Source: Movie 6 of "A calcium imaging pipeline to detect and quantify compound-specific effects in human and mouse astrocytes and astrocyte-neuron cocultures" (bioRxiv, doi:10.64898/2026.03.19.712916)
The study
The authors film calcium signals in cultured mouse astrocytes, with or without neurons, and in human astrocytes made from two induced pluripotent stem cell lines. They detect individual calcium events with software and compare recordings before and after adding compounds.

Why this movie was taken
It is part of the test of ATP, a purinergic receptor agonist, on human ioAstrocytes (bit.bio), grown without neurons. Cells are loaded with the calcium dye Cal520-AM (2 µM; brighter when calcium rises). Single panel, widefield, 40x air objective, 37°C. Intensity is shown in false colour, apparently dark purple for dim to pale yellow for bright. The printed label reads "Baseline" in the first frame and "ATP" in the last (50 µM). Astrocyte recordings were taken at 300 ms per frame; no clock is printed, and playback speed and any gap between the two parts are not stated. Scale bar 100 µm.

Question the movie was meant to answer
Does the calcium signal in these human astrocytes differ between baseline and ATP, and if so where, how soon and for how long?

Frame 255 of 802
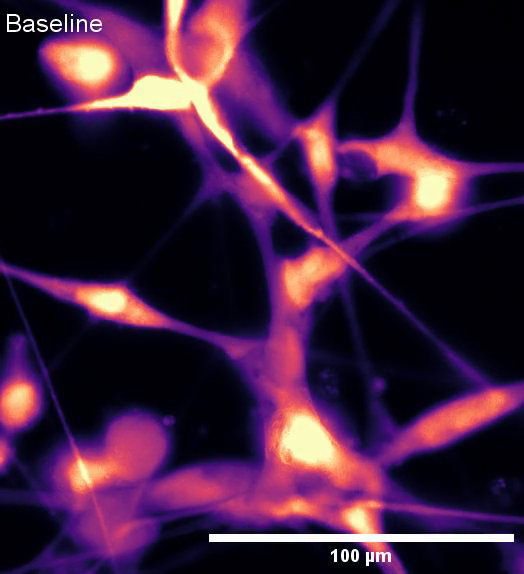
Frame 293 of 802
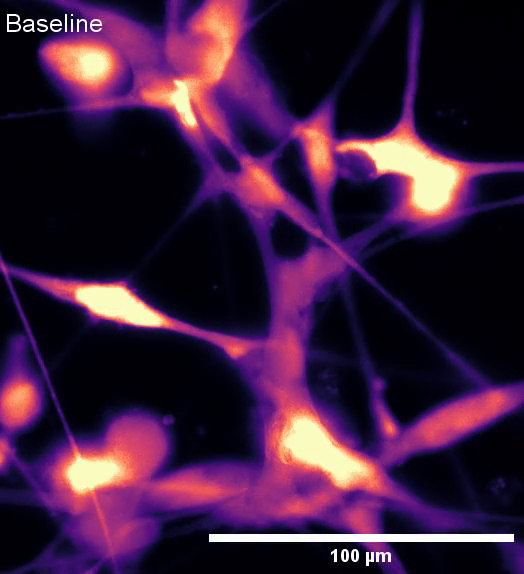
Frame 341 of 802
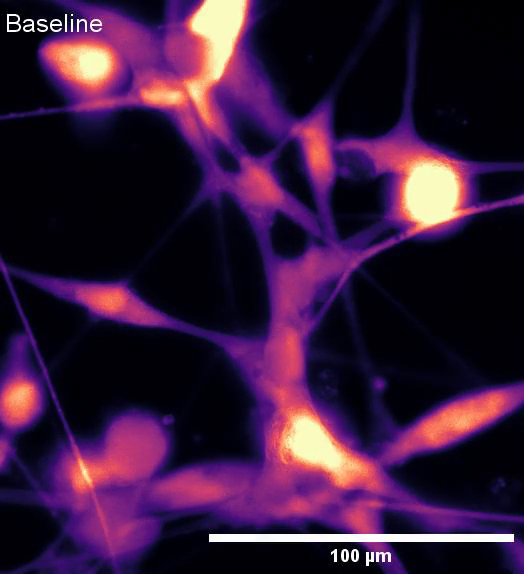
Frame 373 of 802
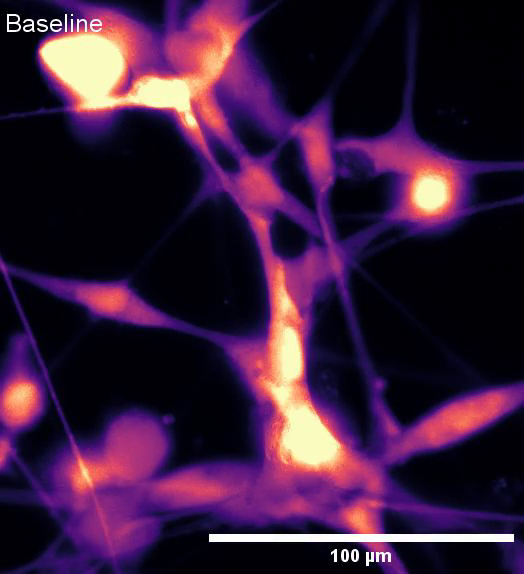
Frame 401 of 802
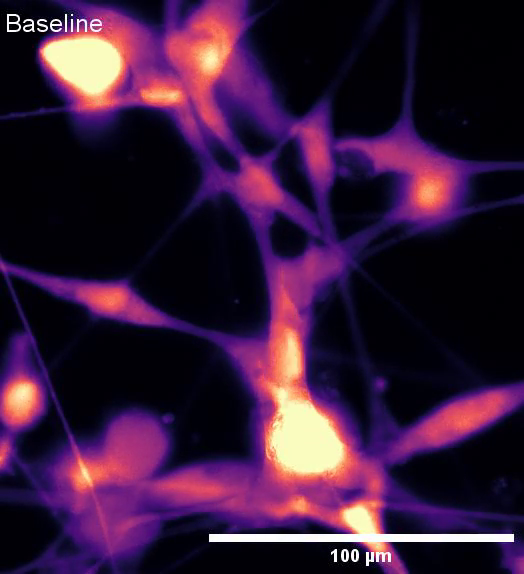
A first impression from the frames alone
Distant astrocytes fire in repeated groups, possibly in a repeated order. The notes call baseline firing asynchronous. In the sampled frames, however, the left spindle and upper-right branched cell have clear large events only twice before the shared rise, and both times together: rising at 252, high at 275-298 and fading by 321, then both high at 403-412 and both low by 433. The small cluster cell is high with them both times (252-275, 403-412), but it also fires alone. The upper-left rounded and bottom-edge cells form another pair, both saturated around 229 and again at 389-401, each time before the first group is seen high. The paired cells are far apart and the tissue between them mostly stays dim, so a single relayed wave is not obvious. Shared diffusible ATP, unseen thin processes, a common out-of-field input or similar intrinsic periods could do this. With two repeats, chance is possible, and the likely recording gap between 401 and 403 leaves the second order untimed.

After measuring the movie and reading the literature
Two distant astrocytes brightened together twice; no group
Two human astrocytes about 100 µm apart had their only two large calcium rises before the ATP response at the same times, somewhat more closely matched than independent cells would usually be, but a larger repeating group and firing order were not established, and the second shared rise began in an unfilmed break between recordings.

What cannot be tested comes first: this movie has two short recordings, no second ioAstrocyte movie and no blocker, so any cause of shared timing is untested. The first reader proposed that distant astrocytes fire in repeated groups, perhaps in a repeated order. I converted colours back to intensity and measured unsaturated pixels in each cell, because many cell bodies saturate.

One pair of 120 stands. The left spindle and the arm of the upper-right branched cell, about 100 µm apart, each have one large baseline event, at frames 245-333 and 239-327. Both are high again when the movie resumes at 403, when no other counted cell passes threshold. Their baseline traces correlate at 0.97, the closest match in the field. Corrected for all pairs, p is 0.005-0.019 against independent timing, but 0.027-0.058 when field-wide busy spells are preserved. Including the restart, chance estimates run from 0.003 to 0.35 depending on how strictly a match is defined.

The wider claim was not established. The small cluster cell correlates negatively with the spindle; its core does brighten across the cut, but goes on rising while the pair fades. The upper-left and bottom cells repeat the same 9-frame lag, which favours the reader, yet that has an 18% chance for this pair and repeated lags are no commoner overall than expected. The cluster's main rise moves from third to first, and the second order is partly unfilmed. Of eleven regions active around the first pair event, only the pair is on at the restart.

What links the pair is unknown. Onset times do not follow position. The spindle's rise enters from its far-left process, away from its partner, so a start outside the field is possible. The pair shares no small fluctuations in the quiet period. Signals also change across the same cut in Movies 2 and 5, so a restart response is not excluded, though neither cell responded at baseline start and the spindle process was already brightening before the cut. A field-wide burst near frame 245 is possible but not robust.

Movie 5 shows no comparable pair (0 of 1 testable). The paper does not report astrocyte coincidence; its rasters carry no cell identity. Correlated distant astrocytes are already described in culture and in vivo.

I judge this a suggestive two-cell coincidence within mainly independent slow activity; a recurring private link is possible, at about 12%.

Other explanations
(1) True shared drive of this pair, e.g. unseen thin process, out-of-field cell or diffusible ATP (about 25%). FOR: r=0.97, the repeat, and the UR arm falling before the spindle both times (315 vs 327; 417 vs 421). AGAINST: that decay order reversed after ATP (533 vs 519); no quiet-period coupling; planar-wave fit R2=0.09, p=0.64. Neutral: the spindle fills from its far-left process inward (half-rise 235, 243, 253, 259, 261), away from the UR cell, so an out-of-field start is possible.
(2) Response to the recording restart (light, lid, stage, medium) causing the second coincidence only (about 15%). FOR: both are already high and mostly falling in the first ATP-labelled frames; signals also jump at this cut in Movie 2 (field mean 28 to 52) and Movie 5 (33.6 to 41), though empty background rises there too. AGAINST: neither cell responds at baseline start (about 1.1x); the spindle's far-left process was already rising before the cut (31 at frame 361 to 53 at 401).
(3) Field-wide burst recruiting both (about 10%). Peak co-activity 11/16, p=0.003, but across merged sets and detrending p runs 0.017-0.58, so not robust; and it would not explain why only the pair is on at 403.
(4) Display, drift or scattered-light artefact: not supported. Background is flat, drift about 1 px before 401 and up to 2 px before the jolt, neighbours do not change together.

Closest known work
Nearest, PMC7672566 (opened): cultured primary astrocytes; events 'remote in space and correlated in time', low-grade functional networks between distant astrocytes at baseline, more long-range links after ATP. Same: correlated distant astrocytes in culture. Left as new: only that one identified pair of human iPSC-derived cells coincided twice.
PMC387267 (opened): rat cortex in vivo; broad 10-100 s cross-correlogram peaks, no relation to distance at baseline. Same: loose coordination of slow events. Differs: in vivo with neurons.
PMC3342170 (opened): NT2-derived human astrocytes with regular spontaneous oscillations about 93 s apart, so similar periods could coincide. Differs: with neurons; no recurring pairs in passages read.
PMC8239356, PMC10419080, PMC9247335, PMC10309582, all opened by keyword: astrocyte network or pattern analysis; no recurring identified pair in passages read.
PMC5640625 (abstract only): waves by gap junction nearby and extracellular ATP farther away, a possible mechanism.

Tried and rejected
Planar wave across the field. Field-wide burst: significant with 16 regions, not robust. Repeated lags across 55 pairs: 5 seen, 3.4 expected, p=0.23. First-pass max-pair statistic was led by two slowly bleaching silent cells (LLround-LLbottom), so it was redone without them. Small-fluctuation coupling: r=0.08 in frames 11-190; r=0.89 in 353-401 and 0.60 in 601-801 rank 14 and 12 of 153, i.e. high but not exceptional. Joint upturn of the pair just before the cut: within normal fluctuation (80th-83rd percentile). Positive control: the same traces detect the real shared ATP rise, 16 of 16 regions reaching half-rise in frames 439-447.

